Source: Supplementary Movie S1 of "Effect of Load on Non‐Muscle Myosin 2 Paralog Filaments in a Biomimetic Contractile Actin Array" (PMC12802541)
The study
The authors rebuild an ordered actin array from purified proteins on glass, with no cells, then add non-muscle myosin 2 filaments and study how the motors behave under load.

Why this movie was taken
It documents the making of the actin array, before any myosin is added. Parallel lines are etched by UV micropatterning into a PEG-passivated coverslip and coated with formin (FH1-FH2 fragment of mDia1), an actin nucleator. A mix of 2 µM G-actin (rabbit skeletal muscle), 10 µM profilin, which suppresses spontaneous assembly, rhodamine-phalloidin and 0.6% methylcellulose, a crowding agent, is then flowed in. Single panel, TIRF microscopy; purple is actin filaments labelled by rhodamine-phalloidin. The two horizontal bands near the top and bottom are the patterned lines. The printed clock, read as min:s, runs from 00:00 to 09:40 over 30 frames, about 20 s apart. Scale bar 10 µm. The methods give a line spacing of 100 µm, but the scale bar suggests roughly half that here.

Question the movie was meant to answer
Where does actin appear relative to the patterned lines, and how do its amount, shape and arrangement change over time?

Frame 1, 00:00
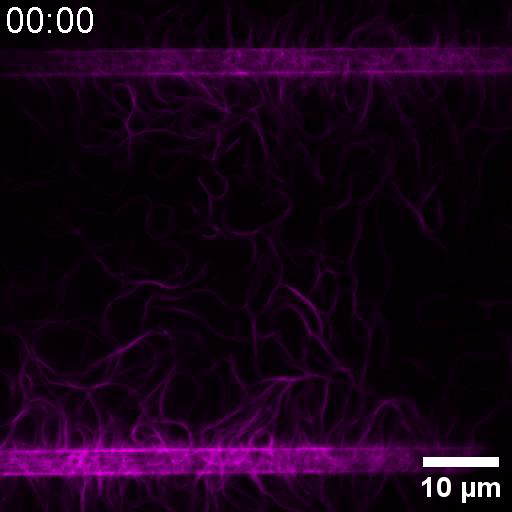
Formin fixed along two etched lines is meant to seed actin filaments there, building an ordered array. From other work, the FH2 dimer nucleates a filament and stays on its fast-growing barbed end, while FH1 gathers profilin-actin and feeds it in. Since the formin is tethered, new subunits should enter at the line and push the older, pointed-end side outward. Profilin suppresses nucleation elsewhere, phalloidin labels and stabilises filaments, and methylcellulose crowds them toward the glass and one another. With no myosin present, the movie tests whether assembly alone can yield filaments rooted on the lines and aligned across the gap.

Assembly is already under way at clock zero, so the first nucleation events are missed. F-actin is densest on both lines, more so on the lower one, and filaments fringe both sides of each, as expected if formin localises nucleation. The gap is sparse and disordered: long filaments curve, loop and cross, and some converge into brighter strands above the lower line, probably bundled by crowding. Some in mid-gap show no visible link to a line, so they may have formed in solution or detached. Polarity and the site of subunit addition cannot be read from this frame. Dimmer line ends could reflect uneven illumination as well as less actin.

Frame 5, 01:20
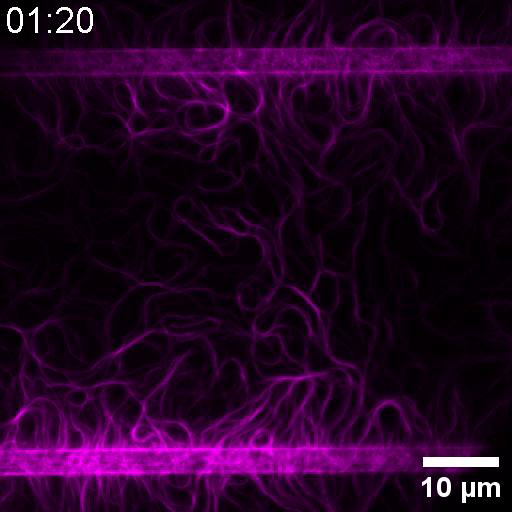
Actin assembly continues on both formin lines, and over 80 s the labelled signal in the fringes rises by about three quarters, against about half in mid-gap. New polymer, filaments settling into the thin TIRF layer and further phalloidin binding could all raise the signal.

The array is gaining length faster than it is straightening. Junctions such as the converging strands above the lower line stay almost in place, while filaments elsewhere bow and curl. A bundle near that line progressively extends into a downward-curving arch, a nearby short strand hooks over by 01:20, and strands below the upper line round into loops. Tethered formin probably adds subunits at the line and pushes filaments outward; where entanglement or crowding holds them back, they would buckle. mDia1 with profilin adds about 44 subunits/s at 1 µM actin [PMC4660058]; scaled to the 2 µM used here, an unhindered filament could gain up to about 20 µm in this time, ample slack. Free barbed ends, at about 10 subunits/s per µM [PMC11117073], would gain only about 4 µm. Free-end growth and drift remain possible, particularly in mid-gap, where strands rearrange early. No cross-gap alignment has emerged.

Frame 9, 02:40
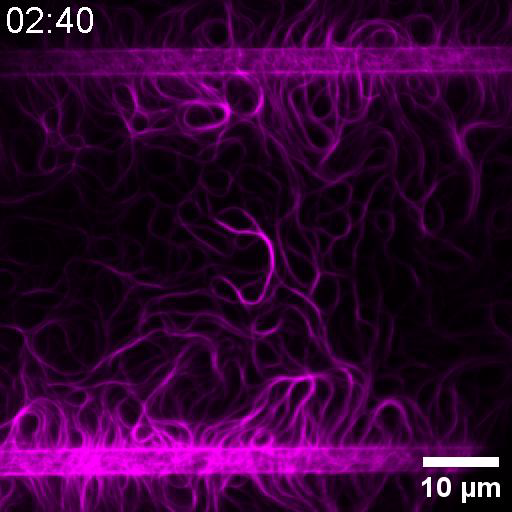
Crowding now appears to reshape the network alongside growth, gathering loose filaments into bundles. Between 01:40 and 02:00 a strongly labelled hook about 15 µm long appears in mid-gap, its lower bend first; by 02:20 the signal runs a further 11 µm or so up along a strand that was already there, and then it barely changes. Each step is two to three times the roughly 5 µm that tethered mDia1 should insert in 20 s, from a published 44 subunits/s at 1 µM actin [PMC4660058]. More likely, a bundle settled from solution into the TIRF layer and zipped onto that strand. Methylcellulose above about 0.2% is known to bundle actin [PMC2443286], and 0.6% is present here.

Beside the lower line, the fan of filaments gathers into fewer, thicker strands, still pinned at its upper junction. Below the upper line, an oval ring brightens into a bundle without clearly changing shape and loops nest inside one another, consistent with continued insertion at the tethered formin feeding slack into held filaments. Fine loops also fill more of the gap. Assembly and bundling are advancing without cross-gap alignment; bundling may even be stabilising the bends.

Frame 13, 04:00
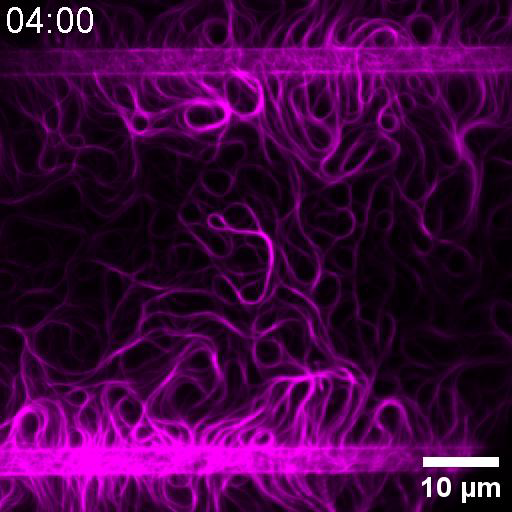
Strand ends are now curling back and closing into loops while the formin lines keep supplying polymer. The clearest case is the mid-gap hook: its free upper end advances slightly by 03:20, then rounds a tight bend and closes into a loop about 2 µm across by 03:40, and the loop persists. The strand does not visibly draw back to make it; its contour gains about 4 µm in 20 s. That is close to the 5 µm expected of tethered mDia1 (44 subunits/s at 1 µM actin [PMC4660058], scaled to 2 µM) and well above the 1 µm or so expected of a free barbed end [PMC11117073]. Length fed from a formin line would fit, although no unbroken path to one can be traced; an end settling into the TIRF layer or capture by a neighbour is also possible. Crowding-driven self-contact probably keeps the loop closed.

Nearer the upper line, a strand end curves round by 03:00 and merges with a lower arc, giving a narrow, nested hairpin by 03:40; a small ring appears beside it and rounds up by 04:00. These fit continued insertion at tethered formin feeding slack into held filaments. Both fringes and the lower line gain signal, and the lower fan's junction lengthens sideways. More polymer is thus going into curved bundles than into cross-gap alignment.

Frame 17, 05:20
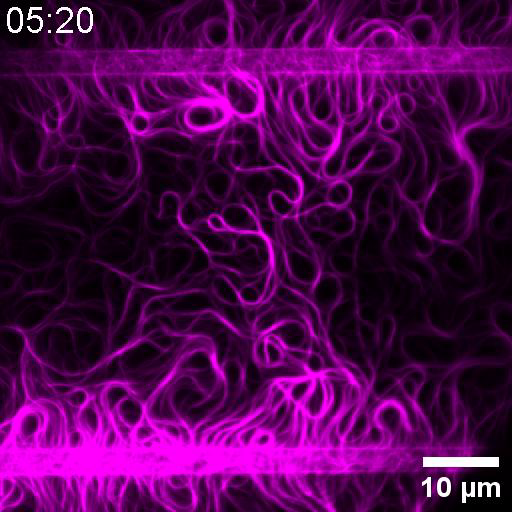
Advancing strand ends are now drawing loops around the lower fan. Its junction hardly moves, but a short end pointing back toward the line at 04:00 rounds a U by 04:20, turns up again by 04:40 and by 05:20 has crossed the fan's filaments, leaving a teardrop that then gains strands. On the far side, another end brightens beyond the junction by 04:20, reaches an existing ring by 04:40, folds into a narrow hairpin by 05:00 and coils inside the ring by 05:20. These ends advance about 1–5 µm per 20 s, at or below the 5 µm expected of tethered mDia1 at 2 µM actin (from 44 subunits/s at 1 µM [PMC4660058]). Tethered formin is probably inserting subunits at the line and pushing older, pointed-end length through the junction, with crowding steering it along neighbours; successive capture of other filaments could look similar.

In the gap below the upper line, a bundle appears as a curl at 04:20, gains an upper arm about 10 µm long by 04:40, then nearly stops changing. That step is about twice the expected insertion rate, so, as with the earlier hook, landing and zippering are more likely. The ring near the upper line thickens without opening, so bundling is probably reinforcing existing curves. Cross-gap alignment is still absent.

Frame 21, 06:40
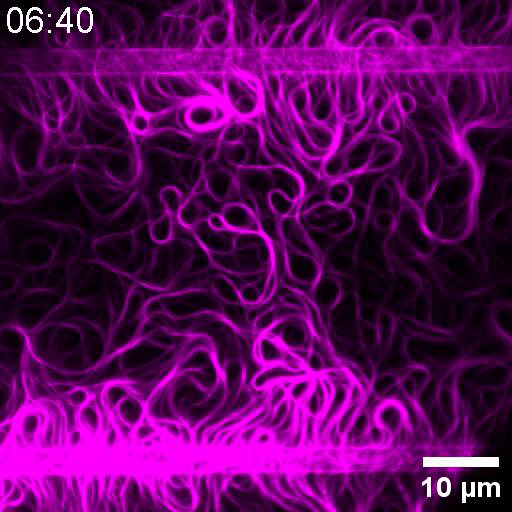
The strand ends that looped around the lower fan are now being captured back at its junction. On the fan's gap side, an end advances about 2 µm by 05:40, then doubles back into a blunt hairpin by 06:00, while the junction barely moves. The coiled strand next to it leaves its ring by 05:40; its end has turned toward the junction by 06:00, advances about 2 µm more by 06:20 and has joined it by 06:40, making a second petal-like loop. Apart from the hairpin turn, which adds about 5 µm in one 20 s step, these advances are slower than the roughly 5 µm expected of unhindered mDia1 [scaled from PMC4660058]. Tethered formin probably supplies the length against restraint, while crowding zips touching bundles together; a neighbouring strand may also have contributed to the new arm.

In mid-gap, a fine hooked filament runs downward by 1–2 µm per step, then rounds a bend by 06:00, adding about 7 µm at once, and closes into a figure-eight by 06:20. The early steps fit growth or length fed from elsewhere; settling of an existing filament may have added to the last one.

The bundle below the upper line at its far side thickens into a continuous U, and most older loops thicken in place, which suggests that bundling is locking curvature in. Filaments still do not align across the gap.

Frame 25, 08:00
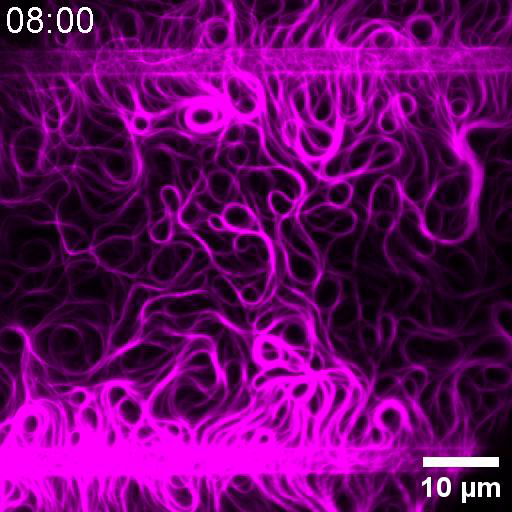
Crowding is now consolidating slack into closed, thicker loops faster than the array is changing layout. Below the middle of the upper line, nested hairpins gather into one heavy U: its left arm thickens by 07:40, and a small side loop emerges from it by 08:00. Tethered formin probably supplies excess length that buckles out where bundled neighbours restrain it. A small ring also appears near the far-side bundle by 07:00 and strengthens, while the coil beside the lower fan tightens into a closed ring by 07:40.

On the opposite side of mid-gap, a short fork appears by 07:20, then gains a bent arm of about 6–7 µm by 07:40. Tethered mDia1 could insert about 5 µm in that time (44 subunits/s at 1 µM actin [PMC4660058], scaled to 2 µM), so speed does not separate an end pushed out from a line from a bundle landing or zipping into place.

The mid-gap hook and most older loops persist, supporting bundling as a lock on curvature. Polymer still accumulates, with mid-gap signal rising faster than earlier, but without cross-gap alignment.

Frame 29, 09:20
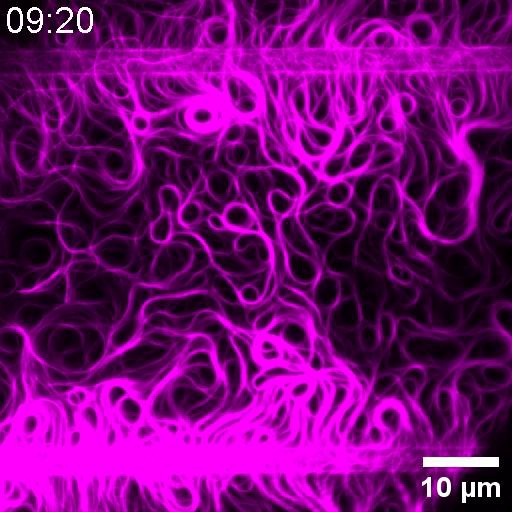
Formin-fed growth and crowding are still turning added length into loops, even this late. On the far side of mid-gap, a descending filament extends and hooks by 08:20, rounds its end by 08:40, and curls back on itself into a small closed loop by 09:00. This sequence fits a filament pushed from its tethered end until its tip bends and sticks to itself. Near the mid-gap hook, a bend in an older strand likewise becomes a ring by 09:20.

At the opposite fork, one arm of about 5 µm appears by 08:40 and lengthens by only about 2 µm by 09:20, while a downward arm gains about 3 µm by 09:00. All of these lie near or below the 5 µm per 20 s expected of tethered mDia1 [scaled from PMC4660058], so insertion at the line could supply them, though the sudden first appearance also fits landing.

Below the upper line, strands split the side loop beside the heavy U and merge at its base, and the oldest ring's wall thickens inward. Most of the lower line is saturated, hiding further gain there. Cross-gap alignment is still missing.

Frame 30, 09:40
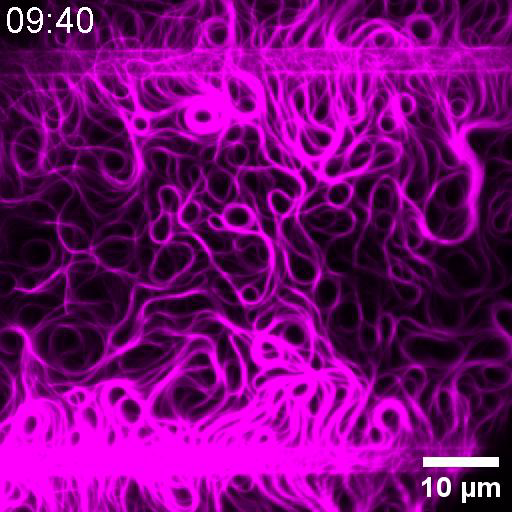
The thick bundles are now mechanically stable while thinner filaments between them keep remodelling, so assembly has not clearly stopped by the end of the movie. The heavy U, the oldest ring and the lower fan's junction barely change over these 20 s. Beside the left arm of the far-side U, however, fine strands gather into a small loop and a diagonal arm, and strands flanking the lower fan enclose a narrow loop. Insertion at tethered formin probably still supplies slack, though landing from solution could contribute. The recently formed ring near the mid-gap hook narrows and becomes angular, so thin loops remain deformable; bundling locks curvature mainly once many filaments have joined.

Overall, formin concentrated actin on and beside both lines, but the gap also filled with polymer. Without myosin, growth and crowding produced a line-rooted network of loops and curved bundles, with straight alignment across the gap still absent.

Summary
Surface-bound formin probably nucleates actin and holds each filament's barbed end while adding profilin-actin, so growth pushes older filament away from the line. Phalloidin stabilises and labels the polymer, and methylcellulose crowds filaments toward the glass and into bundles. At 00:00 both lines already carry dense actin with short fringes, and the gap holds sparse, curved filaments. By 02:40 the fringes are denser, a mid-gap hook has appeared too fast for growth alone, and a ring beside the upper line has become a thick bundle. By 05:20 strand ends around the lower fan have advanced 1–5 µm per 20 s and curled into loops while their junction has barely moved. That is at or below the roughly 5 µm expected of tethered mDia1 (44 subunits/s at 1 µM actin [PMC4660058], scaled to 2 µM). By 08:00 nested hairpins have merged into a heavy U below the upper line. At 09:40 the thick bundles are stable, while thinner filaments have kept looping. Landing from solution probably contributed too. Without flow or myosin, the result is a line-rooted network of loops and curved bundles.

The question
Partly answered. Actin is concentrated on and beside both lines from 00:00, and it later fills much of the gap. Labelled signal rises almost steadily to 09:40: about three-fold on the upper line, seven- to eight-fold in its fringe and seven-fold in mid-gap, where the rise speeds up. These are not polymer amounts: about three quarters of the lower line saturates, and polymerisation, landing in the TIRF layer and phalloidin binding all add signal. Shape is clearer: thin curved filaments become thick bundles, hairpins and rings. Near the lines filaments keep a modest outward bias (alignment index about 0.3, where 1 is perfect), but the gap stays almost unaligned (about 0.1). In the paper's Movie S2, after motility solution and NM2B are added, the same index is already about 0.9 in the first frame; its legend credits the flow with straightening the actin. The first nucleation events precede this movie, and without a formin-free control it cannot prove that formin causes the localisation.

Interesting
1. The upper line gains signal far less than its adjacent bundles: the brightest twentieth of its gap-side fringe outshines it by 04:00. Its gain slows but does not stop, so formin sites are perhaps filling while new length is exported outward; filaments rising out of the TIRF layer could also explain it. High confidence in the pattern, low in the cause. Test: two-colour actin pulse-chase with labelled formin.

2. The oldest ring's hole keeps its size from 02:40 to 04:00, then shrinks from about 4.5 × 2.5 µm to about 2 × 1 µm by 09:40. The outer edge stays put at one end but moves outward on the gap side. Saturation exaggerates the change, though doubling the 04:00 brightness does not reproduce it. Incoming filament may spool inside a bundled wall, trading bending cost for crowding-driven contact. Moderate confidence in the thickening, low in spooling. Test: vary methylcellulose and track sparsely labelled filaments at lower exposure.

3. At 00:00 thin, bright actin tracks follow the edges of both lines. Formin may be enriched there, or the PEG boundary may guide filaments lengthwise, competing with outward growth. Moderate confidence in the tracks, low in the cause. Test: image labelled formin before adding actin and compare line widths and edge profiles.

